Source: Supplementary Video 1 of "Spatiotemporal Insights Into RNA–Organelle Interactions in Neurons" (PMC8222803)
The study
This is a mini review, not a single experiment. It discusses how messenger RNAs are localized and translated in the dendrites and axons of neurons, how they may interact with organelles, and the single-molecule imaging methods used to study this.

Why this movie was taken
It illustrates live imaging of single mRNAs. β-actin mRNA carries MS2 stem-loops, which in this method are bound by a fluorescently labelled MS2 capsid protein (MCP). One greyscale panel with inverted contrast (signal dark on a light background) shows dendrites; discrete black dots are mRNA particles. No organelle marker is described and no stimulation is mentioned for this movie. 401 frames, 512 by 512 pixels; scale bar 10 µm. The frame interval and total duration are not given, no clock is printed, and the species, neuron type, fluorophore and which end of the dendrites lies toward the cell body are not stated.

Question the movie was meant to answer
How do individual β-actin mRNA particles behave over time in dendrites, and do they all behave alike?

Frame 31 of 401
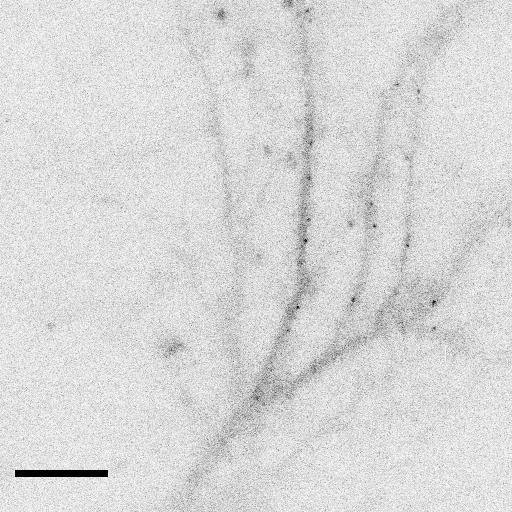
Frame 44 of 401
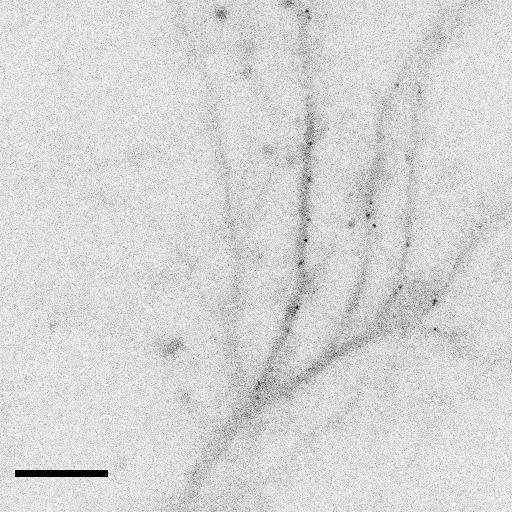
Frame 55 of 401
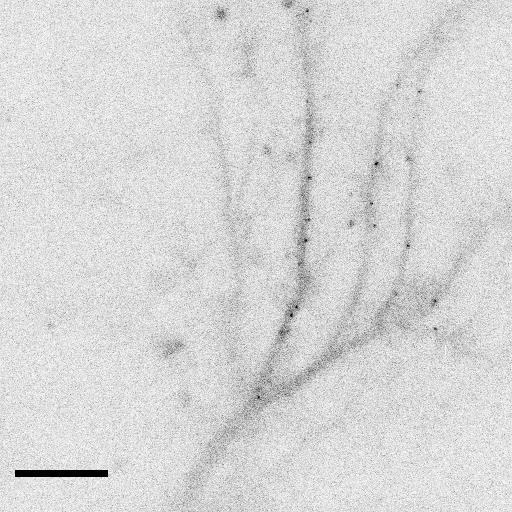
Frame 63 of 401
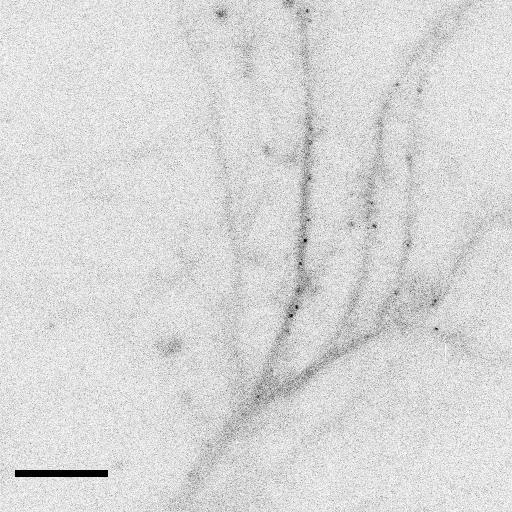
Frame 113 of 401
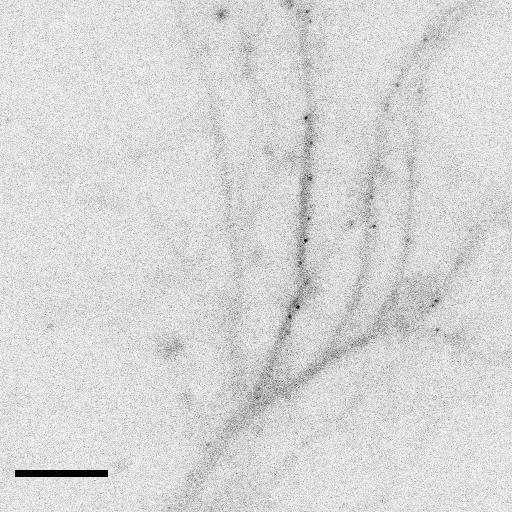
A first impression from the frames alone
Stops beside parked mRNAs may depend on direction: trunkward movers dock, fast outward movers pass. The notes list outward carriers passing residents with no lasting stop (about 46-55, 58-63, 169-205). Movers that halt beside a resident are mainly trunkward: the adjacent-dendrite carrier at 45-51, the turned-back carrier probably held at the bend near 78, the two arrivals near 253, the slow joiner by 304, and the carrier about 1 µm from a weak resident by 333. Inference: docking may be tied to the motor or microtubule set used, for example tracks of one polarity lying closer to anchoring sites, or adaptors that disengage selectively. Mixed microtubule polarity in mammalian dendrites is established, but motor and soma direction are unmarked here. Counterexamples exist: the slow particle passes a bend resident while going trunkward, and an outward carrier stalls about 2 µm short of the bend. The events are few and were not scored blind.

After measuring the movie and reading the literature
Inbound mRNAs stop more often near parked ones
In one movie of mRNA particles in dendrites, trunkward particles stopped in 8 of 20 meetings with a parked particle and outward ones in 4 of 33, but counted per run the difference is not significant, and neither direction stopped beside parked particles clearly more than chance.

The tests that matter most did not support a direction rule. Counted per run, stops beside parked mRNAs occurred in 3 of 7 outward and 5 of 8 trunkward runs (p=0.22), and stops in either direction were not clearly closer to parked particles than chance (trunkward 6 of 13 against 4.0 expected, p=0.14). Blind scoring, more neurons and a soma or microtubule marker are not available.

The movie shows β-actin mRNA particles parked along dendritic branches, with a few running between them. Kymographs of three paths show parked particles as flat lines and movers as slanted ones, with no meaningful drift.

At the level of single meetings there is an asymmetry. With parked particles detected automatically before the mover arrives, and short outward hops included, outward movers stopped in 4 of 33 meetings and trunkward movers in 8 of 20 (p=0.039). My first, hand-marked version was stronger, 2 of 34 against 9 of 19, so part of that strength came from scoring choices. In the hand-marked data the difference survived a split by approach speed, and 30 of 34 outward meetings came from only three runs.

Trunkward runs may simply stop more often anywhere. Comparing stop rates near and away from parked particles, the direction effect was no larger near them (ratio 0.93, interval 0.18-4.34), which is too imprecise to settle it either way.

The individual events are less tidy than claimed. The carrier at frames 45-51 did stop at a resident, and at another at 33-36, but left both. One arrival near 253 rested 0.76 µm away on the other side of the shaft, so it shared a neighbourhood and did not touch. The particle near 78 is unresolved. The outward stall at 130-160 was 0.5-0.75 µm from a weak resident, and an outward hop at 288-300 joined a parked pair.

My preferred account, an inference, is sampling: outward runs that cross the field are long and pass everything, whereas several trunkward runs are short relocations of particles parked in view.

The source paper, including its only figure, uses the video for stop-and-go transport and halting at synapses, not for this comparison. Larger β-actin studies report no directional preference or memory. The nearest work shows a reporter mRNA docking more often at synapses that hold more of it. Stopping at occupied sites split by direction was not found in print, and remains possible but unlikely to hold on this evidence. Motor or microtubule causes are untested.

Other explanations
1. Genuine direction-dependent capture, e.g. by motor or microtubule set (about 12%). For: encounter-level p=0.039 or lower on the objective map, speed split, leave-one-out. Against: per-run p=0.12-0.22 at the main threshold, resident specificity not shown, outward stops near residents exist, no motor, polarity or soma marker.
2. Small-sample chance or scorer choice (about 23%). For: automatic residents and included outward hops weaken the result from p=0.0007 to 0.039; anchors were not blind. Against: direction of effect unchanged in every setting. The ridge search found no convincing untraced long run, but its noise limit is high (shuffled maximum z 8-10), so dim runs could be missed.
3. Speed alone (about 5%). Against: fast approaches 1/23 vs 4/6, and the logistic weight falls on direction, though cells are small.
4. Drift, focus or display artefact: unlikely; residents remain flat lines. Spot overlap can hide pauses of 3 frames or less in either direction.

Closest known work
Nearest: PMC6639396 (opened at passages). Rgs4 reporter mRNA docks and undocks near PSD-95 synapses; event number correlates (R about 0.5) with mRNA already there. Same: stopping at sites that hold mRNA. Different: reporter mRNA, synapse marker, docking not split by direction in the passages read. Left as new: only the comparison of outward and trunkward stopping at occupied sites, which this movie does not establish.
PMC5783941 (opened at passages): dendritic β-actin mRNPs, runs and rests, equal directions, no directional memory. Same particle and kymograph approach; no resident analysis in the passages read.
PMC10946522 (opened at passages): β-actin runs have no directional preference, 1.0 and -1.1 µm/s.
PMC9804286 (opened at passages): β-actin mRNA docks at actin patches, in axons; an example of a shared parking site.
PMC5746200 (opened at passages): dendritic microtubules form polarised bundles that bias transport; makes the mechanism possible, no mRNA docking.
PMC8004493 (seen in a check, not opened): review of directional mRNA transport.

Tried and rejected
Drift or repeated frames: none. Speed as sole cause: not supported. One run driving everything: not supported on hand-marked residents, though three outward runs dominate. Contact docking: not the case for the upper arrival near 253, 0.76 µm across the shaft. Gain in signal at the bend near 78: unresolved. Missed runs: none convincing, search insensitive to dim ones. Hand-marked placement result (p=0.002) not reproduced with automatic residents and firm stops only (4/13 vs 3.2, p=0.41; 31: p=0.07-0.20). Automatic residents in a check included some of the movers' own parking places; a check removes this by fixing residents before the first approach. A run-level line in a check (2/5 vs 9/13) was a hand tally and is replaced by checks. Literature searches for direction-dependent mRNA or dense-core-vesicle capture gave no direct precedent in titles or abstracts.

